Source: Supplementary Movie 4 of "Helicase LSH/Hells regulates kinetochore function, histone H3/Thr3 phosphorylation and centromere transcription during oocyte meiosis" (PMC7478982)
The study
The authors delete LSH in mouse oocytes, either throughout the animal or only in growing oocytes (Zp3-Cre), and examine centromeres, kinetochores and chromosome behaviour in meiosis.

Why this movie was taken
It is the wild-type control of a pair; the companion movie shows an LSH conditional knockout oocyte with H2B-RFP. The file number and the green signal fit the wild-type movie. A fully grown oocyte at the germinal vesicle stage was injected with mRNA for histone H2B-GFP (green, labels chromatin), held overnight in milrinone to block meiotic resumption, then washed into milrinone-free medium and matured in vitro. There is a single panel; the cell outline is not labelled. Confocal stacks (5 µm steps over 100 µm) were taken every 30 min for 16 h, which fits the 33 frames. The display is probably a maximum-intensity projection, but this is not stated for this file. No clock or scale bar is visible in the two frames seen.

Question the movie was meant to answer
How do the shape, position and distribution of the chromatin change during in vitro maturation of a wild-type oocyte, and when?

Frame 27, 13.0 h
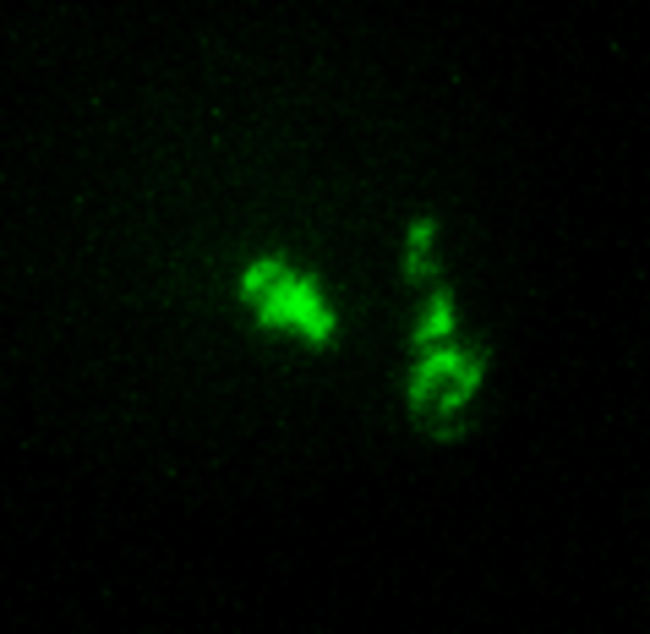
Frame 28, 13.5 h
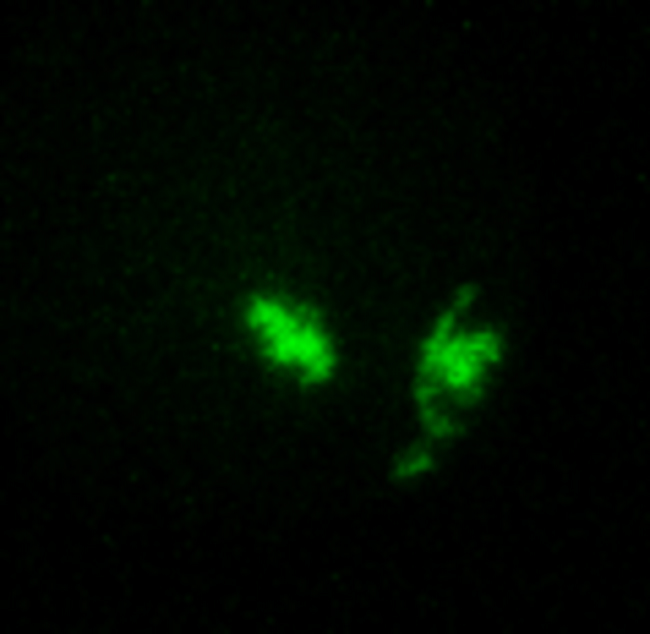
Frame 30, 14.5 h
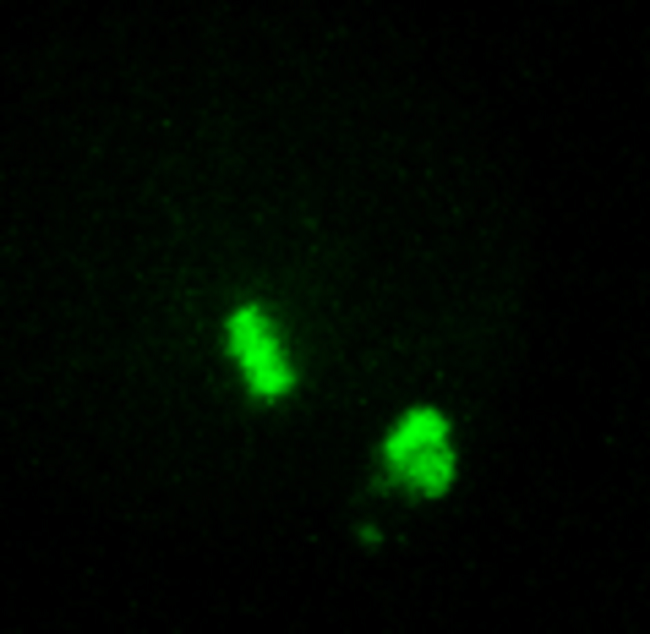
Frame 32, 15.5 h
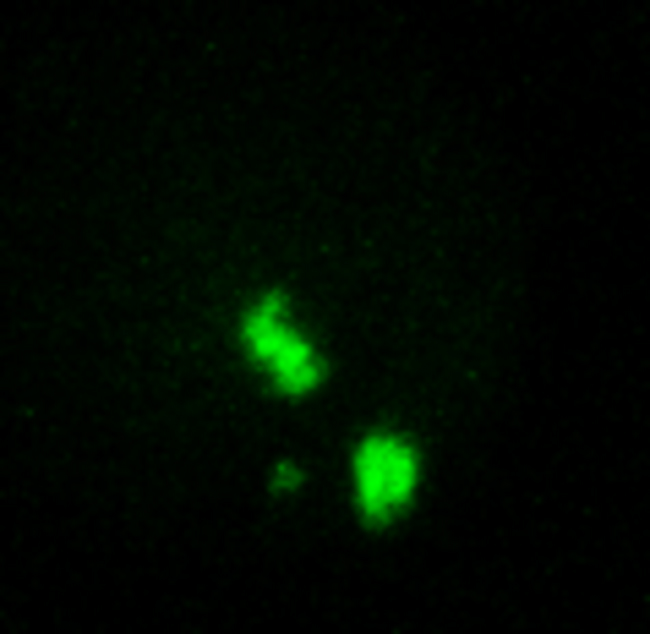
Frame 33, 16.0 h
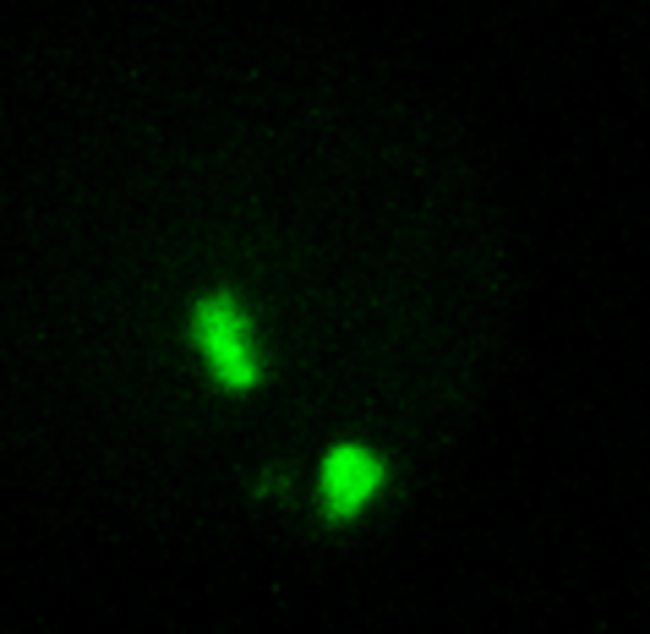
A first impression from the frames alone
Outlying body resolves into two pieces, then becomes one diffuse, fading patch while the main mass stays dense. Seen: a short separate hook of chromatin lies beyond the curved tail at 14.0 h and one small clump at 14.5 h. There are two small bodies at 15.0 h, one patch at 15.5 h and a faint, diffuse patch at 16.0 h. Earlier notes put its signal at about one dyad. Inference: the two bodies could be sister chromatids of one dyad coming apart in the polar body, where centromeric cohesion may not be protected as in the egg. The later blurring could be local decondensation into a micronucleus or degradation while the main mass stays compact. Continuity between frames is assumed, and 5 µm steps could split or dim one body.

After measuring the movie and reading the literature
Stray chromatin near the polar body changes shape
In the one normal mouse egg filmed, a small piece of chromatin really does sit apart from the first polar body's main clump and looks in turn like a hook, a dot, two dots and a loose patch, but the coarse, flattened images cannot show that one chromosome split in two or dissolved.

After meiosis I, half of a mouse oocyte's chromosomes enter the first polar body, each still a pair of sister chromatids. The first reader proposed that one pair, stranded beside the polar-body set, came apart and then dissolved. The decisive tests, counting centromeres and seeing the membrane in fine z steps, cannot be run on this file.

The stranded chromatin is real: present in 5 of 5 frames, in 1 of 1 wild-type oocyte, with summed signal of 22-55 thousand units against background scatter of about 3 thousand. The shapes are as described. The two dots survive smoothing, but appear in 1 of 5 frames.

The story is weaker. The signal does not fade: it falls, doubles and returns to where it began. Only the last frame is looser and dimmer at its peak. 'About one dyad' carries little weight, because isolated prometaphase bodies in this same movie read 0.53 to 1.6 bivalents by the same method. With 5 um slices, a thin body's brightness depends on where it falls between slices.

The best-supported reading is ordinary: one or a few condensed chromosomes loose from a mobile, clumping set, seen at changing angles. The set's tails rearrange just as much in earlier frames. Against this, the last patch is broader than any earlier view, and real loosening at 16 h remains possible. Sister separation is not excluded, but neither is it supported. Even the compartment is unsure: the cell edge at 14.5 h, egg-level haze later.

Fig. 5a appears to show this same egg, and its '14 h' panel holds the spot, unmarked, at the polar-body edge. Supplementary Fig. 4 shows three mutant oocytes and no wild type; both that extruded a polar body, 2 of 2, have small loose bodies near it, one of which stays compact. Stray bodies are therefore not special to this egg, though the mutants cannot serve as normal controls. The only other live movie has no polar-body set in the frames viewed.

A laggard at 9.5 h and donors aged 21-23 days suggest a mundane origin, since a preprint reports lagging in 92% of 3-week-old oocytes. The body cannot be traced between those times, so this is a lead only.

The nearest known result is the source paper itself. Work on predivision concerns meiosis I in aged mice or human arrays. What is left as new is a sequence of shapes in one egg, which these data cannot interpret; the score is low.

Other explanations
1. Sister chromatids of one dyad separating: about 7%. For: two similar pieces in frame 31, sum near one dyad. Against: seen apart in 1 of 5 frames, 24-peak spacing falls again afterwards (two close peaks in frame 32), signal calibration fails, no centromere marker.
2. Real loosening, micronucleus formation or degradation at 16 h: about 13%. For: Rg up, peak down 38%. Against: 1 frame, no rounded outline, sum not below frame 29, movie ends, no lamin or damage marker.
3. Chromatin in a polar-body fragment or bulge, outside the main polar body: about 8%. For: position in Fig. 5a; a split polar body is described in cKO. Against: no membrane seen in the movie, and Fig. 5a covers one time point.
4. Different bodies in successive frames: about 6%. For: 30-min gaps, tails merge and separate. Against: always one small group beside the set.
5. Noise or compression: about 1%. Excluded in practice by blank apertures.
Two ends of one long chromosome are counted within the best reading: the frame-29 hook is longer (about 50-60 px) than the 36 px gap and already has two peaks.

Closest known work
Nearest: PMC7478982 (source; passages, Fig. 5 and Supplementary Fig. 4 opened). Same: this oocyte, and loose bodies near the polar body in mutants. Left as new: only the sequence of shapes from 15 to 16 h in one wild-type oocyte.
PMC13192740 (preprint, passages opened): 92.2% anaphase-I lagging in 3-week-old mouse oocytes; same donor age, but not later polar-body chromatin.
PMC4507009 (passages opened): 3D kinetochore tracking shows sister predivision during MI in aged mice; differs in age, method and timing.
PMC3370038 (passages opened): human polar-body arrays interpreted as premature sister separation; no imaging.
PMC5430445 (passages opened): time-lapse of first polar body degradation in activated mouse eggs; no single chromosomes described in those passages.
PMC3179692: polar bodies destined for degeneration. PMC9858517 and PMC5454377: chromatid separation in the egg; the passages found do not follow it in the polar body.

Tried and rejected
Noise: rejected by blank-aperture sums. Repeated or spliced frames: none. Progressive fading: rejected, sum not monotonic. Counting dyads from summed signal: failed its own control, 0.53-1.6 bivalents for isolated prometaphase bodies, which may themselves be partial or multiple. Compartment from the faint haze: inconclusive. Tracing back to the 9.5 h laggard or the 11.5 h tail spot: not possible through frames 25-28. Movie 5: no polar-body set, saturated. Results against my own reading: frame 33 is truly broader and dimmer, the two peaks in frame 31 survive smoothing, their sum is near one dyad, and the loose dot in cKO oocyte B stays compact.

